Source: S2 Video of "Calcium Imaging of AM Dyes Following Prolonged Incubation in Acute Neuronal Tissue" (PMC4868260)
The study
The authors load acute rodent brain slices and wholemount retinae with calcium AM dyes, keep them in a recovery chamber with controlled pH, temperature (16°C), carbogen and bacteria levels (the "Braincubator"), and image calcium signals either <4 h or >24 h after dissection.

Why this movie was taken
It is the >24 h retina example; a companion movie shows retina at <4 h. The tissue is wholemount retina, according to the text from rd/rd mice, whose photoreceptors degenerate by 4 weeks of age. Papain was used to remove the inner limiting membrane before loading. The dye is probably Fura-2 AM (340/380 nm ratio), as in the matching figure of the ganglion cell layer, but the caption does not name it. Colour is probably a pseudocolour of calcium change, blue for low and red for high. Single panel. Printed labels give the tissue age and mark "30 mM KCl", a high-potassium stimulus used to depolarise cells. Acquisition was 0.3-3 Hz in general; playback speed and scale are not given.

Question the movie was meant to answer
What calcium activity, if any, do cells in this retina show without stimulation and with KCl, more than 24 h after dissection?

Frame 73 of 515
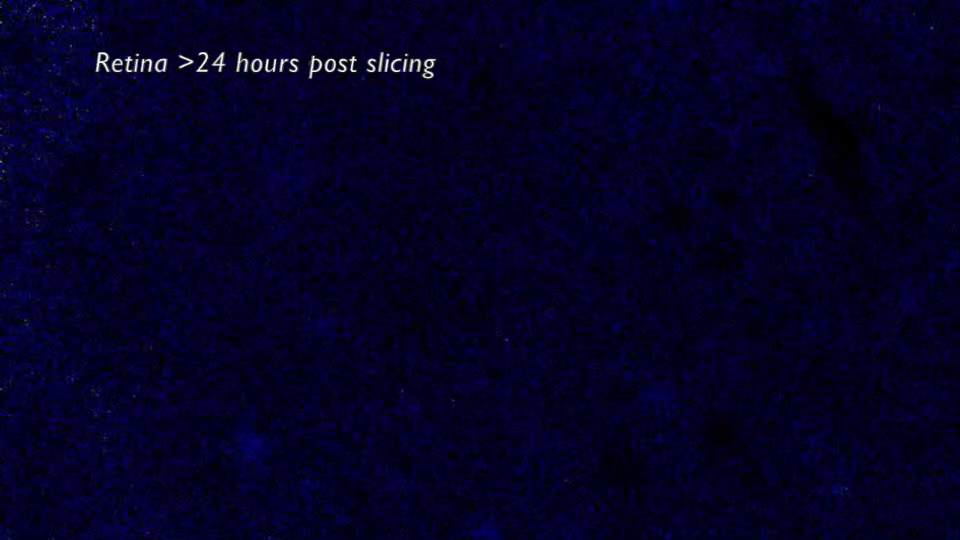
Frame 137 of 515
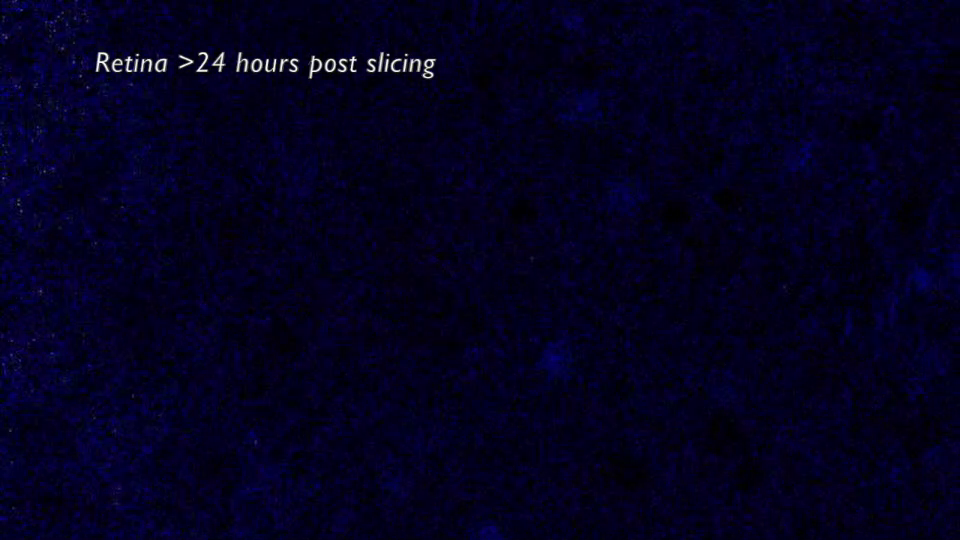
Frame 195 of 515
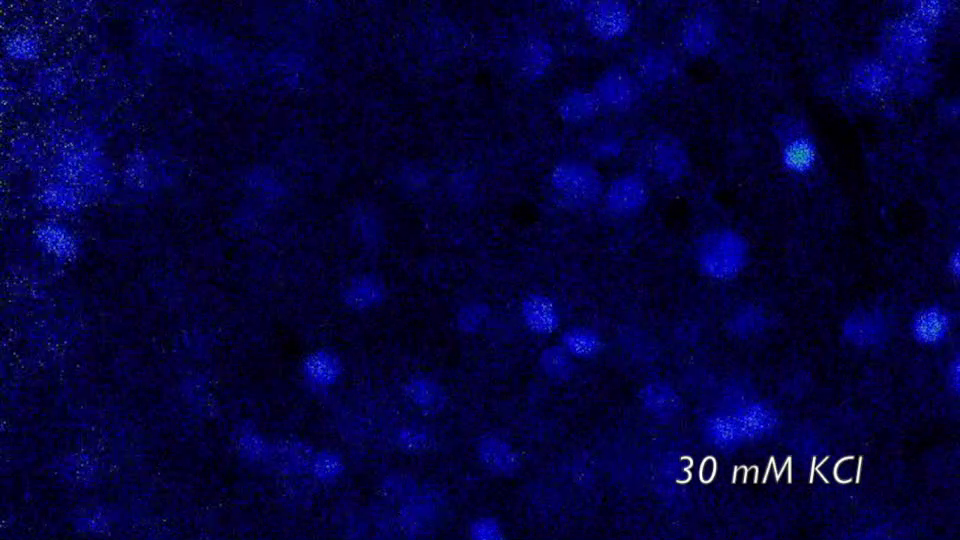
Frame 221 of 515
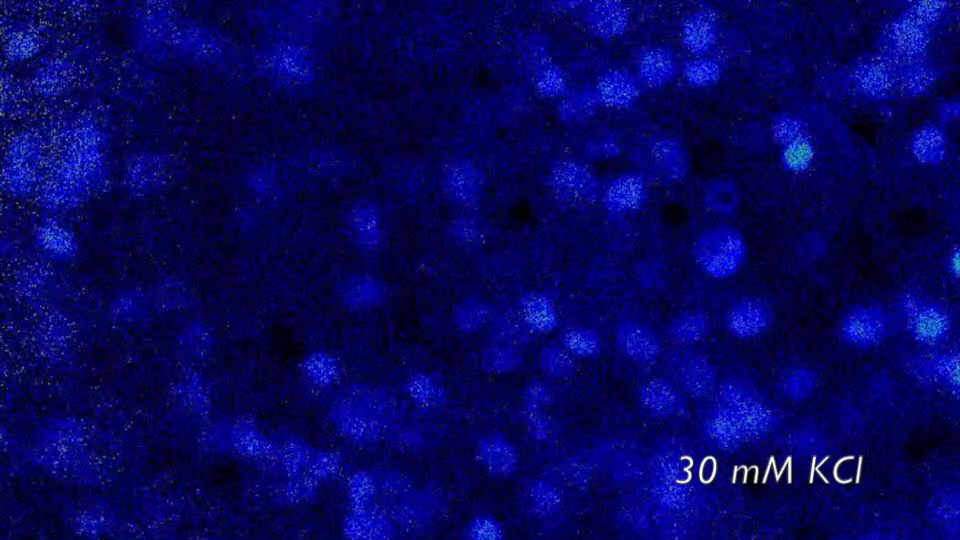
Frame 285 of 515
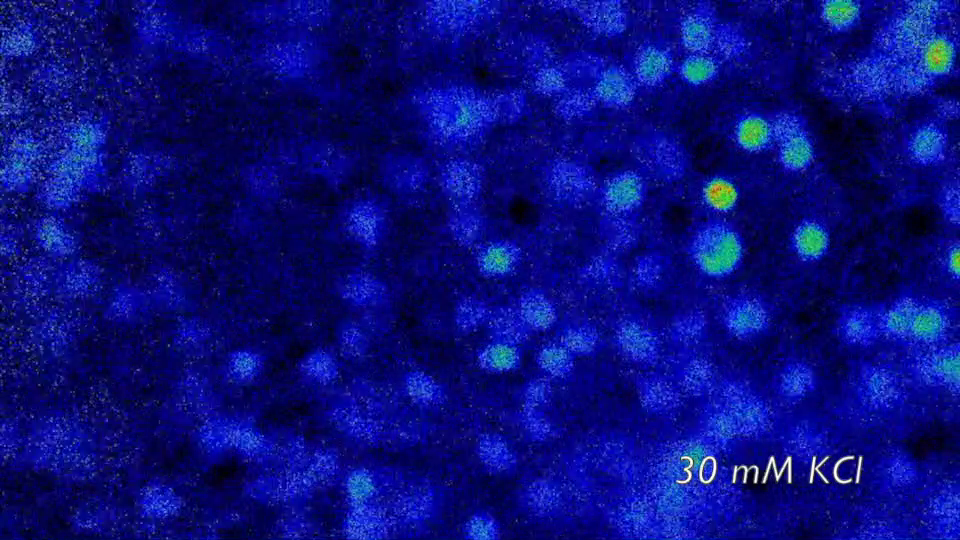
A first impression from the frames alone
A cell that had sunk below its surroundings before stimulation becomes the strongest potassium responder, filling from rim to centre. Seen: this soma-sized profile is dark by about frame 52 and still dark at 195. It has a raised rim with a dark centre at 221, is filled at 225, and is high on the scale by 239-253. Dozens of cells had already reached a low plateau by then. Established: high potassium opens voltage-gated calcium channels, and nuclear calcium can lag cytoplasmic calcium. Inference: the cell was loaded and kept a calcium gradient, but had a delayed threshold-like entry (spike or plateau potential, glutamate receptors, store release) or began losing calcium control. If the display is a change from reference, a low or falling baseline would also exaggerate its response. Darkness in this movie therefore cannot be read as death or missing dye.

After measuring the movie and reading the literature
One dark retinal cell becomes the strongest responder
In one movie, one cell that looked darker than its surroundings before potassium was added rose late and steeply to become the brightest of 60 cells measured; its brief ring shape may come from a colour scale that cannot show values below zero, and most other dark spots never became bright.

The pixels bear out the first reader for one cell. A small cell just above a large soma has a core that sinks below its surroundings within the first tens of frames and mostly reads zero until potassium arrives. Corrected for slow drift, its position matches the later bright cell to about a pixel, so no neighbour slid in. An all-round rim appears near frame 213, the centre catches up at 222-223, and the cell climbs more steeply and higher than any of 60 interior responders, while starting nearly last. One correction: the others were not on a plateau; only 6 of 60 had passed 80% of their final rise at frame 221.

The tests that would settle the cause (raw 340 and 380 nm images, unclipped values, nuclear stain, washout, blockers) cannot be run on this movie. Everything below about mechanism is inference.

The late climb is probably real calcium entry. Several late cells that were not dark show the same slow foot and sudden acceleration, and the 10 late starters end higher than the other 50. Slow arrival of potassium carrying a cell past threshold is the ordinary reading: the paper's own cortical recording starts to spike as potassium rises, and sodium and calcium channel blockers reduce potassium responses in ganglion cells. But the late-strong link is absent in the fresh retina movie.

The ring is ambiguous. The display stops at black, so an equal rise over a core hidden below zero would show first at the rim. Such a model fits well, with a hidden deficit chosen to suit. Against it, two other dark responders with 40-45% of core pixels at zero show no ring, so clipping alone is not enough. A true nuclear lag also remains possible, though published lags are sub-second or absent and the apparent lag here is about six source frames, roughly six seconds by inference.

Why the core was dark is open. In the fresh retina the strongest responder is flanked by a bright-left, dark-right pair typical of movement. The target also has a left bright crescent, although its darkest point is central. Movement, focus or a raised signal in the reference frames could contribute.

Darkness does not predict response: there is no correlation across 60 cells, and 9 of 14 dark spots stay dim. What survives is narrow: one dark spot in this display was a loaded, responsive cell, so darkness alone does not prove death or missing dye. The paper plots cell-to-cell spread but not this pattern.

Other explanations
A. True cytoplasm-first, nucleus-later calcium rise. For: all-round rim over about 7 source frames, absent in two other clipped dark responders. Against: published Fura-2 nuclear lag is under a second or none is found, against about 6 s apparent here; clipping makes this an upper bound. About 30%.
The following concern the initial darkness and may combine:
B. Sideways movement since F0. For: left-bright/right-dark polarity here and around S1's strongest cell. Against: the minimum is at the drift-corrected centre; the neighbouring dark spot has its crescent on another side; field shift over frames 60-150 is only 0.1-0.3 px. Shift between F0 and frame 60 is unmeasured. About 30% as a contributor.
C. Focus change. For: dark core smaller than the cell with a slightly bright surround. Against: neighbours do not share it strongly. About 20%.
D. Spontaneous calcium rise at F0, then return to rest. For: dark within tens of frames; spontaneous activity is common. Against: only the core goes dark. About 25%.
E. Neighbour sliding in: rejected.
Others: F. Loss of calcium control: late, abrupt, persists, but KCl stays on; about 10%, not testable without washout. G. Video coding: block edges at 212-215 can delay dim changes, but the ring lasts longer.

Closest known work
NEAREST: PMC9795003 (opened). Fura-2 ratio in cultured hippocampal neurons; resting nuclear calcium below the centre (61 v 85 nM), nuclear rise delayed under depolarisation (flux peak 0.6 s v 0.2 s, field stimulation). Same: low resting nucleus, edge before nucleus. Differs: cell type, calibrated, sub-second, many cells.
PMC1950097 (opened): calcium crosses the nuclear envelope of hippocampal neurons with no measurable delay; uncaging, not KCl. Argues against a long nuclear lag.
PMC3885580 (opened): high-potassium calcium rises in rat retinal ganglion cells, reduced by several calcium channel blockers and by TTX (40%). Same tissue and stimulus kind; ROI means at 5 s intervals.
PMC9390602 (opened): mouse ganglion cell types differ in depolarisation by +5 mM potassium; voltage, not calcium.
PMC9313431 (not opened, abstract opening only): delayed calcium deregulation under glutamate.
LEFT AS NEW: only a single-cell description in retina of a dark core, then ring, then strongest response; no new mechanism.

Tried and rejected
Neighbour sliding in: rejected by tracking.
Dark before means strong after: against, 60 cells, rho -0.15, p=0.26; of 14 dark spots 9 ended at or below 0.28, 4 at 0.73-1.27, 1 at 3.4. In S1 18 of 20 ended at or below 0.57 and the two exceptions (0.8, 2.05) were read at or beside bright cells.
Ring in other dark responders: of the 4 others, 0 show a comparable ring (leads 0.003, 0.063, 0.034, 0.004 v 0.229). This counts against clipping as a sufficient cause; two of the four were hardly clipped (8% and 3% of core pixels at zero).
Rim-first in S1: larger leads than the target's 0.092 occur (up to 0.42), but mostly in cells of the noisy left/top region with high baseline scatter, so unusable as a test either way.
Late means strong in S1: no.
Matching Fig 4A to this field: by eye only, no clear match.
First script ran out of memory.

